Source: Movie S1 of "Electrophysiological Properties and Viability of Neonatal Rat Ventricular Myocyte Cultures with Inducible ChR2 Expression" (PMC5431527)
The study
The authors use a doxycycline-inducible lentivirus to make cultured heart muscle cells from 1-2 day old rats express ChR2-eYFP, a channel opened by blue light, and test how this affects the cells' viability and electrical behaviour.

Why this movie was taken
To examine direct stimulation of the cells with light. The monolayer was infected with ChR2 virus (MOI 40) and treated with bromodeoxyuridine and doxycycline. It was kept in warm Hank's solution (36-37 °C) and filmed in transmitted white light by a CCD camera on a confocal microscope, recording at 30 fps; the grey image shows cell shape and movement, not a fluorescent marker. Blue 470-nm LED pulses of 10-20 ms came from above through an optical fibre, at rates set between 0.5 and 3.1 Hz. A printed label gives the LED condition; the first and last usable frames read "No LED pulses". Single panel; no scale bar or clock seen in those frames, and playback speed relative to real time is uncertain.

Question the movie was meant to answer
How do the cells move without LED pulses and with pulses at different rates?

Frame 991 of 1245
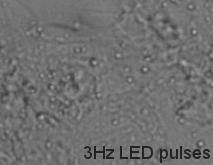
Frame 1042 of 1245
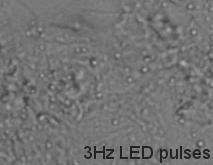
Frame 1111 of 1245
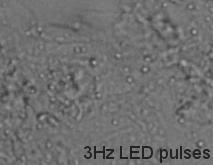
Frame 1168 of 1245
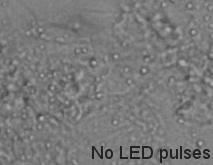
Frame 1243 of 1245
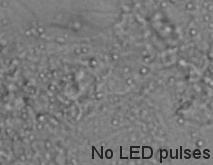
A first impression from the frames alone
After 3 Hz pacing the synchronous sheet breaks into local twitches and no common beat returns. Seen: up to the end of 3 Hz, paced and spontaneous beats all moved the whole field in one pattern. Afterwards groups twitch separately near 1141, 1150, 1171 and 1219, and no sheet-wide beat occurs for nearly six seconds (at about 20 frames per real second). Earlier spontaneous gaps were at most about 65 frames. Known: rapid pacing can load the sarcoplasmic reticulum and cause spontaneous calcium release; gap-junction coupling can fall when cytosolic calcium is high. Inference: this is either local calcium release below the threshold for a propagated action potential, or excitation that starts but is blocked between groups. The background does not mention it, and it could be a viability limit of optical pacing.

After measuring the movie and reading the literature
Scattered local twitches follow fast light pacing
After one spell of light pacing at about 3 beats per second, patches of a rat heart-cell sheet twitched separately at least five times and no beat of the whole filmed field returned before the film ended, whereas all eight beats in the four earlier light-off periods moved the whole field.

What cannot be tested comes first. There is one movie with one 3 Hz train, always last, and only movement was recorded. Calcium, voltage, repeatability and the role of ChR2 are untested.

A sheet of neonatal rat ventricular cells normally beats as one, because an action potential begun anywhere spreads through gap junctions. In the four LED-off windows before 3 Hz that holds: 8 of 8 events moved the whole field (90-101 of 150 blocks) and none was local, at any of three thresholds. After the last 3 Hz flash at frame 1120 it no longer holds. There are five clear local contractions, at 1132, 1141, 1150, 1171 and 1219, in different places and covering 17-40 blocks, and no whole-field beat in the remaining 120 frames. Their maps match a normal beat at only r 0.01-0.32, whereas even the rising and falling frames of normal beats match at 0.54 or more. At the main focus each moves further than the same spot does in a full beat, as expected when cells shorten against relaxed neighbours. Hidden light pulses are unlikely, since the periodic brightness dip ends and recovery is smooth.

Some measurements went against a stronger claim. Two weaker events, 1138 and 1198, fail the strictest threshold and do not exceed normal movement; 1138 resembles a normal beat's tail. The second patch at 1141 and 1219 could be pulled. The silent period is about twice the longest completed earlier interval, but the window after 2 Hz was cut off at 57 frames.

So the observation is confirmed, and the interpretation partly supported. Early crowding and later thinning at several foci fit calcium after-contractions, with overdrive silencing the usual pacemaker (inference). Local action potentials that fail to spread remain a close rival, given brief patch-wide twitches and two patches moving together in two events. Loss of coupling is less likely, since the field still moved as a whole at 1123. A viability limit is not shown: the resting image is unchanged (r=0.98).

The source paper reports 3.1 Hz as the highest stable capture and cites this movie, but neither its text, Figures 4-7 nor the supplement describes what follows a train. The nearest opened result is in caffeine-treated rat trabeculae, where releases lose synchrony after stimulation stops. What is left as new is the drug-free, light-paced neonatal sheet, from a single train. Randomised 1, 2 and 3 Hz light and electrical trains with calcium and voltage dyes would settle it.

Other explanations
1. Local action potentials that fail to spread (block, or reduced coupling): about 0.33. For: brief patch-wide twitches, sites that re-fire, two distant patches together in 2 of 5 clear events. Against: the field moved as a whole at 1123 (flow r 0.87-0.89 with earlier beats; map r 0.95), so coupling would have to fail within about 0.6 s. Block by post-pacing depolarisation is not excluded.

2. Injury from cumulative blue light or heat: about 0.08; may overlap with calcium overload. For: 3 Hz came last and had most pulses. Against: rest image unchanged (r=0.98), activity thins out.

3. Light pulses continuing after 1120 with partial capture: about 0.03. Against: no flash, missing gain dip, irregular events up to 1219.

4. Image artefact (gain recovery, splice, compression, stage motion): about 0.03. Against: different places move at different times, 1171 and 1219 come after the gain settled, and the same measure gives 0 local events in 161 earlier decoded frames.

5. Passive pull or the tail of normal beats: about 0.03 for the five clear events; open for 1138 and 1198 and for the upper-right patch at 1141 and 1219.

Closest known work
Nearest opened: PMC6062622, rat trabeculae with caffeine (Figure 8). After stimulation stops, a uniform calcium release is followed by releases that lose amplitude and synchrony until only sporadic waves remain; now and then a synchronous release comes much later. Same: asynchronous local activity after pacing in coupled rat myocardium. Differs: adult muscle, electrical pacing, calcium dye, drug present. Left as new here: drug-free neonatal sheet, light pacing, seen as local contraction, no uniform first event.

PMC3656860 (opened): theory of how spontaneous calcium release is synchronised among cells; discusses Wasserstrom 2010 on intact rat heart with high calcium and rapid pacing. Model, no monolayer. Wasserstrom 2010 (PMC2967435) and Xie 2010 (PMC2931729) could not be opened.

PMC12221671 (opened): subthreshold DADs in a pause after 10 Hz pacing, RyR2-mutant mouse hearts with isoproterenol; voltage, not local contraction.

PMC8448166 (opened): channelrhodopsin currents in NRVMs fall with repeated pulses; passages read do not report after-contractions.

PMC4452796 (opened): spontaneous activity of neonatal rat monolayers on two substrates; passages found do not concern the period after pacing.

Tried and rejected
Flash and gain artefact. Whole-field beats hidden between decoded frames: rejected, they span at least two decoded frames. Local events as phases of a normal beat: rejected for five, not for 1138. Local events earlier: 0 in four windows at three thresholds; single-block hits occur only in the tails of whole beats. My first claim that passive pull was excluded generally: narrowed to the main foci of five events. Loss of synchrony inside the 3 Hz train: map correlation with a whole beat was median 0.90, minimum 0.55, no worse than at 2 Hz (0.81, 0.45), but folded traces scattered more than at 2 Hz (SD up to 0.13 against 0.07), and 3-frame sampling of a 6.7-frame period is too coarse to decide.

